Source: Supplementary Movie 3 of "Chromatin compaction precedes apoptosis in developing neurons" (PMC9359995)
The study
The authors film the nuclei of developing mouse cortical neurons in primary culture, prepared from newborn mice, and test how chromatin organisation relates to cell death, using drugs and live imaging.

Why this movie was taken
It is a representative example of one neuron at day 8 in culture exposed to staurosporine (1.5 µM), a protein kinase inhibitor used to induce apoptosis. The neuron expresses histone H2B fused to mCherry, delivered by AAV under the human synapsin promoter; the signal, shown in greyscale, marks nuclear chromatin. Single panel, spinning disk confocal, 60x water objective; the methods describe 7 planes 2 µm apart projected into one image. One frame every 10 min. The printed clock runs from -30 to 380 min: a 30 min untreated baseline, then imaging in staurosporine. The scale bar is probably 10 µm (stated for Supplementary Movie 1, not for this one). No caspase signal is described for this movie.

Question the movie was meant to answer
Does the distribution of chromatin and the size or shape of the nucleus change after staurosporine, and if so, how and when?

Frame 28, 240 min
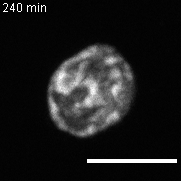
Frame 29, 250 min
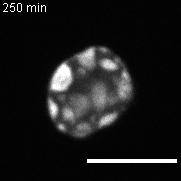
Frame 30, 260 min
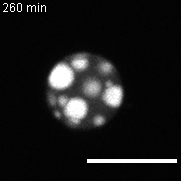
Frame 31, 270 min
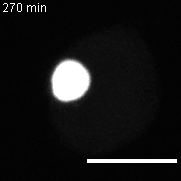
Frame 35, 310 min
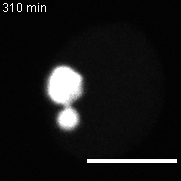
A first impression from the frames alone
Fusion of all chromatin bodies and escape of H2B-mCherry fall in the same 10 min interval. At 260 min about ten separate round bodies lie in one circular nucleus filled with weak H2B signal. At 270 min there is one mass, and a much larger, fainter bounded haze has appeared. The coincidence suggests one mechanical event: the nuclear boundary fails, the soluble nucleoplasmic pool escapes, and the bodies collapse together. Coarsening alone looks too slow, because bodies micrometres apart would have to meet and merge within minutes after 10 min as separate bodies. The order is unseen: rupture may cause the collapse, or contraction may burst the envelope. Inference: the haze is the former inter-body signal, diluted.

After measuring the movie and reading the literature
Dying nucleus leaks and collapses within ten minutes
In one dying mouse neuron, separate chromatin balls gathered into a single mass and tagged histone spread through a much larger compartment, probably the cell body, within the same ten minutes; how much spread roughly fits what had lain between the balls, but one cell at this frame rate cannot show which came first or whether one caused the other.

The deciding test, envelope and free nuclear markers filmed at 10-30 s, cannot be run here; cause and order are therefore untested, and the event was filmed in one neuron.

That neuron, dying in staurosporine, passes from a coarse chromatin network (240 min) to bodies mostly at the rim (250), round balls in a circular nucleus (260) and one saturated mass (270). A large faint haze appears in the last step. It is real: in a fixed region outside the chromatin, signal is 0.30-0.43 grey levels above background until 260 min and 9.22 at 270. Background is constant and the haze is flat with a definite edge, so it is neither rescaling nor glare. Because the mass is saturated, true fusion cannot be told from tight packing; a second lobe stands out again from 310 min.

The haze roughly fits a diluted nucleoplasmic pool. Between the balls lay an estimated 117,000-220,000 units; the haze holds 75,000 measured directly, 112,000 extrapolated. Dilution of about 4.8-fold is near the 3.8-5 expected from size. The projection type is unstated, so this is consistency, not proof. The outer boundary is probably the plasma membrane, unmarked.

The single-event reading is weaker. The nucleus rounded and lost 21% of its projected area before any detectable release. Earlier intervals changed the chromatin as fast, so coarsening is not shown to be too slow. The pairing is missing in both other apoptotic movies and in the necrosis-like one, although small rises around the nucleus in Movies 2 and 4 leave minor release open. In Fig. 5a another neuron shows separate balls with dark gaps and no visible nuclear fill, hinting that losing the pool need not gather the balls at once. Independent caspase-driven events are as likely as a causal link.

The paper shows this cell but skips the transition: Fig. 1c stops at separate balls, Fig. 1b resumes with one mass. Collapse is described; I found no mention of histone escape. A reviewer asked whether the bodies were membrane-bounded, and the authors left permeability open. Supplementary Fig. 5 images were not opened. Envelope leakage, release of nuclear proteins and contractile collapse are established. What is left is a timing bound in one cell: contraction begins with the pool retained, then release and gathering both occur within the next 10 min.

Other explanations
1. Independent caspase-driven events coinciding within one frame. For: 10 min sampling, n = 1, Fig. 5a stage 4, and the PMC2713420 abstract, where nuclear events downstream of caspase-3 are largely independent. Against: nothing direct. About 0.45; this is as likely as a causal link.
2. If linked, contraction first: shrinkage (-21% by 260 min) drove the bodies together and emptied the envelope. For: contraction precedes haze. Rupture first is not excluded. About 0.25 overall.
3. Pore-level leakiness rather than a tear. For: PMC7184752 describes caspase-dependent leakiness. Not distinguishable.
4. Haze is a ballooned nucleus. For: no membrane marker. Against: nucleus was 62 um2 and shrinking, haze 152 um2 a frame later and soma-like in outline. About 0.1.
5. Haze includes H2B freshly released from chromatin. The pool alone suffices, but saturation prevents an H2B balance. About 0.2.
6. Glare or display scaling: flat bounded profile and constant background reject it. Below 0.03.
7. Coarsening inside an intact nucleus, with the haze unrelated: does not explain haze. The claim that coarsening is too slow is not established.

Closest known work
PMC7184752 (opened by passages; nearest): review. Caspases raise nuclear envelope permeability, then breakdown and chromatin destruction; Bax-dependent bubbles rupture and send nuclear proteins, including histone H1.2, to the cytosol. Same: nuclear protein release in apoptosis. Left as new: only the timing bound in 1 neuron, that H2B release and gathering of bodies share one 10 min interval after contraction has begun.
PMC8508646 (opened by passages): review. Lamin cleavage plus ROCK/actomyosin contraction drives nuclear collapse and fragmentation; nuclear bubbles discharge contents. Differs: mostly fragmentation.
PMC2713420 (abstract only): caspase-3-dependent nuclear events largely independent; bears on rival 1.
PMC9359995 (source, opened): collapse and stages, no escape measurement found.
Searches 36 and 37 found nothing closer in the open PMC index, which is not a full literature search.

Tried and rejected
Glare or rescaling: rejected. Slow leak before 270 min: not found, by a measure that detects 9.2 afterwards. Total H2B balance: not possible, mass saturated; unsaturated stacks are needed. The ring measure is unreliable once haze fills the field, so the fixed mask was used for the main movie. First haze script failed on frames without haze, rerun. "Coarsening is too slow": not upheld. True fusion as against packing: not resolvable.

